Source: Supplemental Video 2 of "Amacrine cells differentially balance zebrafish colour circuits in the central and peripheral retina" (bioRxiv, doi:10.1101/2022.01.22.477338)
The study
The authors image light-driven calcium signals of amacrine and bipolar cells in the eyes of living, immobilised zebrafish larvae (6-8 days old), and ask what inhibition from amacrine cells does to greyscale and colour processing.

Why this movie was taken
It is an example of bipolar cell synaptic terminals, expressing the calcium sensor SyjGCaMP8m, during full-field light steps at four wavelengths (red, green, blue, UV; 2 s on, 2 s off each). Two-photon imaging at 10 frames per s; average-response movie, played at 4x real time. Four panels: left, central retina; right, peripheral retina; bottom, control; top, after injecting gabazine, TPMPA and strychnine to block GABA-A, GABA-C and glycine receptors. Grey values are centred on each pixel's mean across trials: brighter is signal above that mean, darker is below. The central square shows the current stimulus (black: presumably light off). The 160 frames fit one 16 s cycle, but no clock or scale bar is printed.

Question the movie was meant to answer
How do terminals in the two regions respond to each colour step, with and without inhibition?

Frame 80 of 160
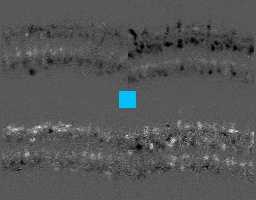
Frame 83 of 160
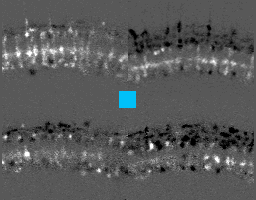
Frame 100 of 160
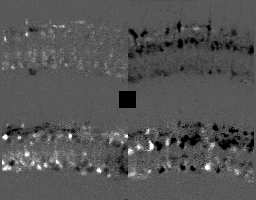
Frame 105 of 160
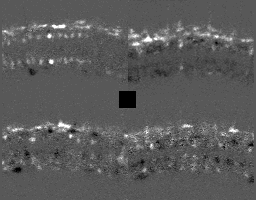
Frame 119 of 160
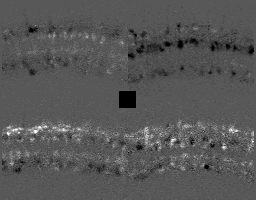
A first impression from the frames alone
Paired central terminal rows fire together at green and blue offset but not at red offset. The frames show two spaced rows rising and falling together after green (64) and after blue (105), at roughly matching lateral positions. They do not do so after red (23-28). Nearly the same terminals gain calcium at red onset (5) and UV onset (121-124). Inference: they are lobes of one bistratified bipolar type in which red (and UV) drive opposes green and blue drive. GABA and glycine receptors are blocked, so the opponency would come from cones or horizontal-cell circuits that survive the drugs. Control shows no matched lower row, so inhibition may hide it. Calcium left over from UV could mask an offset response there.

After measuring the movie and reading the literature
Two terminal rows fire at green/blue offset, not red
In one drug-treated zebrafish retina scan, terminals in two separate layers light up together when green or blue light ends but not when red ends, and about seven of nine vertically aligned pairs share this colour pattern, though whether each pair is one cell was not shown.

Three tests that the claim needs cannot be run here: tracing one axon to both layers, a second drug-treated central scan, and removal of one cone type. Cell identity and mechanism therefore stay untested.

What is seen: in the blocked central panel, terminals in two rows, at about 72% and 15% depth, brighten at green and blue offset, and at red and UV onset, but not at red offset. Choosing terminals by green offset only and pairing them automatically, both members carry the full signature in 7 of 9 pairs; choosing terminals blind to response, in 4 of 10. Off-layer terminals in the same panel fire strongly at red offset, so red could have produced one. The signature occurs in 16/88 local maxima here, 0/87 blocked-peripheral, 1/75 and 3/87 in control. The observation is confirmed for this one scan.

Are the pairs single cells? Aligned traces agree better than shuffled ones in all three selections (p=0.0007 or less for selected, 0.011 for unselected pairs), and mid-band terminals in the same columns differ. But similarity falls smoothly with lateral distance, most neighbour comparisons are not significant (p 0.07-0.31; one, on hand-pair residuals, is 0.008), the aligned partner is the best match in only 5/8, 5/9 and 3/10, and positions do not pair beyond chance. I put one-cell identity at 45%, level with stacked types or a gradient.

Do green and blue oppose red and UV? Weakly. In only 1/8 pairs do both members fall during green, in 0/8 during blue; most rise a little at onset, less than their flanks. They are better called terminals with a colour-selective offset response, close to the paper's drug-unmasked On-Off terminals.

Possible source (inferred): under the same drugs green-cone calcium rises to red, falls to green and blue and ignores UV (Fig S4). Sign-conserving green-cone drive would give the red, green and blue offsets; UV-on needs an inverted input, most simply UV cones. The lack of clear falls counts against this.

That inhibition hides the pattern is untested, because control terminals are not matched. Video 1 is the same scan in white light and cannot repeat the test.

The paper plots On-Off and opponent terminals at both depths and notes rare R+G-U+ terminals, but its Off changes mostly co-vary across colours, so this is a minority pattern. Two-bouton zebrafish bipolar cells are known anatomically (PMC3224687). What is left as new is the shared signature of two rows, in one scan.

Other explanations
1. Different cell types of similar tuning stacked in the same cone columns, or a lateral gradient (about 45%). For: smooth fall-off with distance, failed position tests, mostly non-significant neighbour tests. Against: hand-pair residual test 8/8; mid-band terminals in the same columns differ.
2. Drug-unmasked On-Off terminals whose Off part is colour-selective, without sign opponency (about 50%; a functional description that can hold together with either cell-identity reading). For: green/blue onset rises in 6-8 of 8, no fall in most; the paper reports unmasked On-Off terminals. Against: no red-off event; rises smaller than flanks, so spill is possible. This directly weakens the first reader's 'opposes'.
3. Pixel mixing with outer Off-layer terminals (under 10%): those fire at red offset, these do not.
4. Saturation/carry-over: not the cause of green/blue events; but UV-off is hidden (58% of lower and 29% of upper ROIs reach the white limit), so UV-off is untested.
5. Weak red: unlikely, red-on is +53 and Off-layer red-off is full size; intensity matching in cone units untested.
6. Amacrine signals using other transmitters: not excluded; listed by the authors.
7. 'Inhibition hides the lower row': untested. Signature 1/75 in control-central, but terminals are not matched in the dense line.

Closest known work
Nearest: the source preprint (opened) and its published version PMC7619013 (opened by keyword): same data; On-Off and opponent terminals after block, both depths plotted as histograms. Left as new: the two rows share one colour signature and many aligned pairs match.
PMC8669161 Bartel 2021 (opened in part): 29 bipolar functional clusters, opponency inherited from cones, one triphasic cluster, clusters needing mixed signs; inhibition intact, no linking of terminals; says mixed signs at dendrites are thought not to occur.
PMC3224687 (opened by keyword): xfz3 bipolar types with two or three boutons across the IPL (a two-bouton B-ON s3/s5 type); anatomy only, and not shown to match these depths.
PMC12585175 (opened by keyword): EAAT5b/7 loss reduces red and UV-blue but not green ERG responses; different method.
Giant danio On-Off colour-opponent bipolar cells: memory only, not found by search.

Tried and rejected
Tests that went against pairing: circular shift 0.48 and interval shuffle p=0.43; row cross-correlation 0.69 falls to 0.29 after clipping the brightest pair; neighbour tests p=0.31, 0.08, 0.25, 0.07, 0.23; best-in-row 5/8, 5/9, 3/10; amplitude matching of hand pairs Spearman 0.68 (p=0.06) for green and 0.40 (p=0.32) for blue; pair 60/57 residual 0.06.
Against opponency: falls below dark in both members in 1/8 pairs (green), 0/8 (blue).
Corrected from my first version: common-cell 60% to 45%, cone mechanism 55% to 45%, novel case 0.3 to 0.2; the blue-selected ROI counts (14/14, 12/12) were circular for blue and 2-3 of the upper ROIs were Off-layer terminals, so they are replaced by a check.
Rejected as causes: duplicate frames and saturation for green/blue offset. White-offset transient in Video 1: not seen.

